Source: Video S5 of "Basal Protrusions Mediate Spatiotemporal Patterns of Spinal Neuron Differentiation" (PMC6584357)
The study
The authors image the spinal cord of living, anaesthetised zebrafish embryos by confocal time-lapse and ask what controls where and when neurons differentiate along its length, combining imaging with mutants and a mathematical model.

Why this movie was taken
It is part of the basic description of one neuron type in embryos not described as mutant. The Tg(vsx1:GFP) line marks Vsx1 cells in green: GFP is detectable in a progenitor just before its last division and is kept by its two daughter neurons, so the authors use the appearance of adjacent GFP daughters as the start of differentiation. Single panel, dorsal view, maximum projection of a confocal stack. Recordings of this kind covered somite levels 9-14 at 19-27 h post fertilization. The printed clock runs from 0 to 222 min, about 3 min per frame if evenly spaced (the methods give 5-8 min for this type of recording). No scale bar is visible.

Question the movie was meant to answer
Where and when do GFP-expressing cells appear along the spinal cord, and do they change position, brightness or shape over time?

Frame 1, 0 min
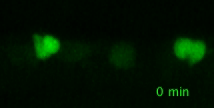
The developing spinal cord is a neuroepithelium in which progenitors either keep cycling or leave to become neurons, and this recording asks how those decisions are arranged along the body axis. In the Vsx1 lineage, a progenitor switches on vsx1:GFP shortly before its last division and passes the protein to both daughters. Earlier work shows that Notch signalling between these sisters makes one an excitatory V2a and the other an inhibitory V2b interneuron. Delta–Notch signalling also holds neighbouring progenitors back from differentiating, so where new pairs appear relative to older ones could reveal how far that inhibition reaches.

At the start, cells along this stretch of cord are at different stages. Two widely separated sites already hold strong GFP in what look like adjacent daughters: a dimmer, wedge-shaped cell pressed against a rounder, brighter one at one site, and two similarly bright lobes at the other. By the authors' criterion, differentiation has begun there. Between them, one rounded cell has weak GFP and no visible partner, so it is probably a progenitor approaching division; an even fainter patch beside the first pair may be another. Greater depth could also dim them, so rising GFP followed by division would be the test. No long processes are clearly resolved yet.

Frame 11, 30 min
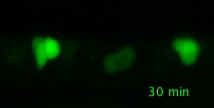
The weakly labelled progenitor between the two established pairs probably undergoes its terminal division early in this interval. It stays nearly circular through 9 min, as cells do in mitosis, then by 12 min is abruptly about 1.6 times as long as wide, stretched across the cord without a change in area, as a cell separating its chromosomes might be. It is boxy at 15 min, indented on one side at 21-24 min, and by 30 min a two-lobed body with similar vsx1:GFP in each lobe, lying obliquely to the cord's long axis. Sisters that overlap in depth and then turn would explain this sequence. No clear boundary separates the lobes, so a reshaping single cell remains possible. Total GFP rises by about half, so if they are sisters, division came while the reporter was still weak, and a new pair is starting between two older ones.

The older neurons are remodelling. In the first pair, the wedge-shaped cell extends a tapering end across the cord while its brighter partner stays rounded, perhaps an early difference between sisters. In the other pair, the lobes increasingly overlap in projection, so sliding or rotation could explain their compaction, and a faint, short process points away from its outer side at 3-21 min. The fainter patches have not become strong GFP cells.

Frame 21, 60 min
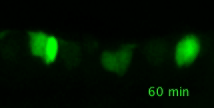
The young neurons keep remodelling, probably by adjusting adhesion and their cytoskeleton as they leave the epithelial arrangement. In the first pair, the dimmer neuron gradually withdraws its tapering end and becomes broad and blocky by 54 min, so that extension was transient. If it pointed toward the midline, this could be an apical process retracting. By 60 min the cell has drawn out a pointed corner on its opposite side, facing a faint arc along the edge of the cell row. Segments of that arc appear at the field edge from 36 min and reach the pair at 51 min, so a thin process already runs there, though its owner is unclear. The brighter partner stays rounded until 54 min, then appears narrow and elongated across the cord, either by changing shape or by turning.

The new central cells remain joined as two lobes, now with a deeper cleft, which supports sisters without proving it. A faint piece of process lies beside the sister facing the first pair at 33-45 min and is gone by 51 min; by 60 min the other sister has a short, thin process toward the far pair. Their GFP rises by about a third. In the far pair, the projecting lobe disappears at 51-54 min, leaving one oval outline; overlap is likelier than loss.

Several faint rounded cells between the pairs are becoming slightly clearer, perhaps progenitors beginning vsx1:GFP expression, though none has visibly divided.

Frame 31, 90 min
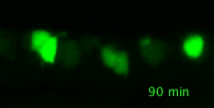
The young neurons have thin processes along the cord's long axis, mostly near one edge of the cell row, probably its outer, basal side. In other work, differentiating spinal neurons first extend long, DeltaD-rich basal protrusions both ways along the cord while still attached apically, and retract them before making an axon (PMC7550624). These processes have the right place and direction, but this movie shows no Delta or signalling. The fine arc running from the first pair away from the centre is clear at 63-72 min and gone by 78 min. On the opposite side, a short process at 66-69 min becomes a longer, fainter strand at 75 min; only fragments remain at 81-84 min, and a short stub is visible at 90 min. Basal protrusions reported elsewhere last for hours, so these may be briefer filopodia, or thin parts may fall below detection.

The central pair's process apparently loses its visible base, while its distal part reaches the next faint cell and becomes a compact spot there by 78-81 min. A retained tip or another cell's protrusion could explain this.

The first pair's brighter neuron draws out a long taper toward the probable apical side at 84-87 min and shortens it by 90 min, consistent with a lasting apical attachment. Its dimmer partner and the central cells gain GFP, consistent with continued reporter accumulation. The far pair becomes a compact, rounded outline. None of the faint cells visibly divides.

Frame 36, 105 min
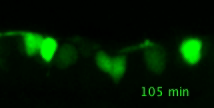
A longer process advances along the probable basal edge beyond the first pair. Almost nothing is visible at the field edge at 93 min; by 96 min a strand ends short of the pair, and by 99-102 min it meets the dimmer neuron's outer corner as a continuous arc, retracing the 63-72 min path. Because the far part comes first, a tip growing in from a neuron outside the field is the simplest reading. A thin process already joined to the dimmer neuron and filling with GFP would look similar.

Near the central pair, faint material over one sister from 96 min becomes, by 105 min, a strand reaching the spot beside the faint neighbour, whose tip looks forked. This favours the earlier idea that the spot was a retained, perhaps growth-cone-like tip.

The first pair's brighter neuron tapers toward the opposite side, trailing a barely detectable thread from 96 min, probably a remaining apical attachment. In other work, spinal neurons give up this attachment and their basal protrusions before starting an axon (PMC9638849), so this neuron probably has no axon yet. The central sisters' cleft deepens. The faint cell beside the first pair becomes rounder and about half brighter, but nothing visibly divides.

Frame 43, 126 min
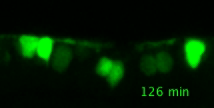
A vsx1:GFP progenitor in the gap between the central and far pairs undergoes what is probably its terminal division, the clearest in this movie so far. It loses its apical point and rounds up by 117-123 min, and by 126 min two similar, weakly labelled daughters lie side by side along the cord. Both remain dim, as expected if they share GFP made shortly before mitosis. They lie within the neuron row, fitting other work showing that Vsx1 progenitors can divide away from the apical surface (PMC5356445). Differentiation is thus filling a gap between older pairs. The faint cell beside the first pair also becomes compact and round at 108-111 min, then elongates across the cord by 126 min without a visible cleft, so no division can be claimed there.

Above the new daughters, the strand shifts toward the far pair and has no visible base at the central cells, weakening my attribution to a central sister.

At 108-111 min the outer strand runs over the basal faces of both neurons of the first pair, and from 114 min a process emerges on the other side, nearing the central pair by 120-126 min while the outer part dims sharply. One growing tip passing over the pair would explain this, as would the brighter neuron's own basal protrusion. Its axon is less likely, because its apical thread is still visible to about 120 min and leaves a short taper at 126 min. The far pair's outline also tapers on that side.

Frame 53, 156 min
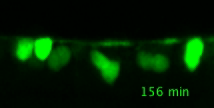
A process along the basal edge grows past the central pair and closes most of the gap to the far pair. It broadens into a branched, growth-cone-like shape at 135 min, lingers above the central cells until about 141 min, and then bright segments appear progressively farther along, nearing the far pair by 153-156 min. A strand also shows beyond the far pair from 141 min. Travel in one direction past several cells fits an axon from a neuron outside the field, since both V2a and V2b neurons send axons down the same side of the cord (PMC9799969). Overlapping basal protrusions of the labelled neurons could also look like this, and which cell owns each segment is unclear.

The first pair's brighter neuron tapers to a point at 135 min, blunts at 141 min, tapers again at 144 min and rounds off by 150 min, so its probable apical withdrawal was not steady.

The faint vsx1:GFP cell beside the first pair shows a shallow groove between two dim halves at 156 min, but it has kept the same oval proportions since about 147 min, without the abrupt split seen at 126 min. Division is therefore unproven, although its GFP rises by about a third.

One central sister stretches toward the strand, perhaps preparing a basal process. GFP in the daughters of the 126 min division nearly doubles.

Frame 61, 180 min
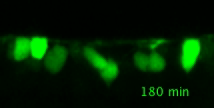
A growth-cone-like swelling in the basal strand is probably exploring the sisters born at 126 min. By 165 min, material in the strand gathers into a bright swelling above them, which broadens at 168-171 min, branches by 177 min and then forms a slanted arm reaching down to the sister nearer the far pair. A faint bridge and a small peak on that sister suggest contact, but the arm could equally be her own basal process. The swelling could belong to a passing axon or to a basal protrusion; GFP filling the cell does not tell them apart. The near-continuous strand seen at 156 min has thinned, so it is not yet stable.

In the central pair, one sister becomes a slender rod angled toward the strand while the other stays round with a short opposite taper, so the sisters now differ in shape. The far pair's taper sharpens into a thread by 171 min and shortens by 177 min, consistent with unsteady apical withdrawal.

The faint cell beside the first pair is notched at 165 and 171-177 min and a single oval at 180 min, so the notch comes and goes and a division is not shown.

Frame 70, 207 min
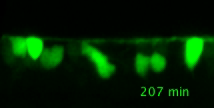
The growth-cone-like tip in the basal strand has withdrawn from the sisters born at 126 min and moved on toward the far pair. By 186 min the slanted arm folds into a compact swelling, which stretches along the strand at 189 min and, as beaded segments, meets the far pair's basal corner by 192-198 min. Because the arm left without the sister, it was probably a branch sampling her surface rather than her own process. A second bright segment leaves the first pair's inner corner at 192 min and moves toward the central pair by 204 min, again in the same direction. By 207 min a thin, nearly continuous strand links the first pair to the far pair and continues beyond it. Repeated one-way travel fits several axons following a shared path, but basal protrusions of these neurons may contribute.

Those sisters brighten and, by 204-207 min, separate except for a narrow bridge, strengthening the case for division; one now tapers apically. The central pair loses its apical taper by 198 min, and its slender sister's end reaches the strand by 207 min. The cell beside the first pair becomes notched again, but its division remains unproven. Its GFP is now about twice the level at which the gap progenitor divided, so it may be a late progenitor or a neuron whose sister is hidden in depth.

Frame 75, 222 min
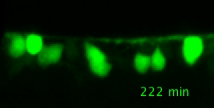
A sister born at 126 min, the one nearer the far pair, now seems to be making her own basal process. A small peak on her basal side at 213 min persists and sharpens by 222 min, pointing toward the strand but not clearly reaching it. Her partner loses most of its apical taper by 213 min and stays blunt, so the sisters differ in shape, though this does not reveal V2a or V2b fate.

The central pair's slender end draws back from the strand by 213-216 min and thickens, so that contact was brief. Its two bodies overlap more, leaving their sister relationship unproven. The basal strand persists, but bright segments shift and become beaded, consistent with processes still growing within it.

The cell beside the first pair becomes wedge-shaped without dividing. Several much fainter patches now lie on the apical side of the first pair, one of them elongated across the cord, perhaps further Vsx1 cells beginning to express GFP.

Overall, probable new pairs arose at about 12 and 126 min between older pairs, fitting other evidence that basal protrusions delay differentiation within their reach only for a time (PMC7550624), although the movie does not test its cause.

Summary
Vsx1 progenitors switch on GFP, divide and leave GFP in two daughter neurons; Delta–Notch signalling is known to restrain other cells from differentiating. Two sites held strong GFP at 0 min. Between them, a dim round cell stretched abruptly at 12 min, probably dividing, and was two-lobed by 30 min, although its bodies overlapped again by 222 min. The clearest division came between 123 and 126 min, between the central and far sites, and its similar, dim daughters brightened and nearly separated by 204–207 min.

Older neurons tapered and rounded unsteadily, probably while withdrawing from the apical side. Thin processes lay along the probable basal edge from 36–51 min, faded by 78 min, and returned from 96 min. From then, bright tips advanced from the first site's side past the central cells, nearing the far site by 156 min; a near-continuous strand spanned the sites by 207 min and persisted, beaded, at 222 min. Two kinds of process could be mixed here. Spinal neurons are known to extend DeltaD-rich basal protrusions both ways before apical detachment and retract them before making an axon (PMC7550624). V2a and V2b neurons later send axons down the cord (PMC9799969), and one-way travel fits axons entering from outside the field. GFP alone does not separate them or show any signal.

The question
The movie answers this partly. GFP cells occupy one row: two separated bright sites and a dim central cell at 0 min, a probable central pair from 12–30 min, and a clearer new pair at 126 min. Faint cells in the gaps are visible by 60 min, and others beside the first pair late on, so GFP appears before identifiable pairs. Relative positions change: the central-to-far spacing widens by about two-fifths between 0 and 222 min, while first-to-central spacing shrinks by about a sixth. GFP rises several-fold in the central cells and more than doubles in the 126 min pair, though depth and saturation of the brightest neurons limit comparison. Shapes change greatly, with rounding, tapering and basal processes (60, 126, 180, 222 min). One short stretch cannot establish a general spacing rule or its cause.

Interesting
1. The cell beside the first pair gains GFP for over two hours, reaching about twice the level at which the gap progenitor divided, and becomes notched and then wedge-shaped without a proven division. It may be delayed by its neighbours, or be a neuron whose sister is hidden in depth; it was briefly round at 108–111 min. Confidence is low. Nuclear and membrane markers would reveal any division, and ablating the first pair would test inhibition.

2. Basal processes extend, fade and regrow, and a branch leaves one 126 min sister after apparent contact (180–192 min). The first pair's brighter neuron still has an apical thread when a process emerges beside it (114–120 min), which fits a basal protrusion or a passing axon better than its own axon. Confidence in the dynamics is high, in ownership and signalling low. Single-cell membrane labelling with tagged Delta and a live Notch reporter, then shortening protrusions, would test this.

3. The gap containing the 126 min pair widens while the neighbouring gap shrinks, so uniform growth does not explain it; neuron movement or local tissue growth might, and could carry cells beyond an inhibitory range. Confidence is moderate for the widening, low for the link. Tracking all nuclei, and altering proliferation, would test it.

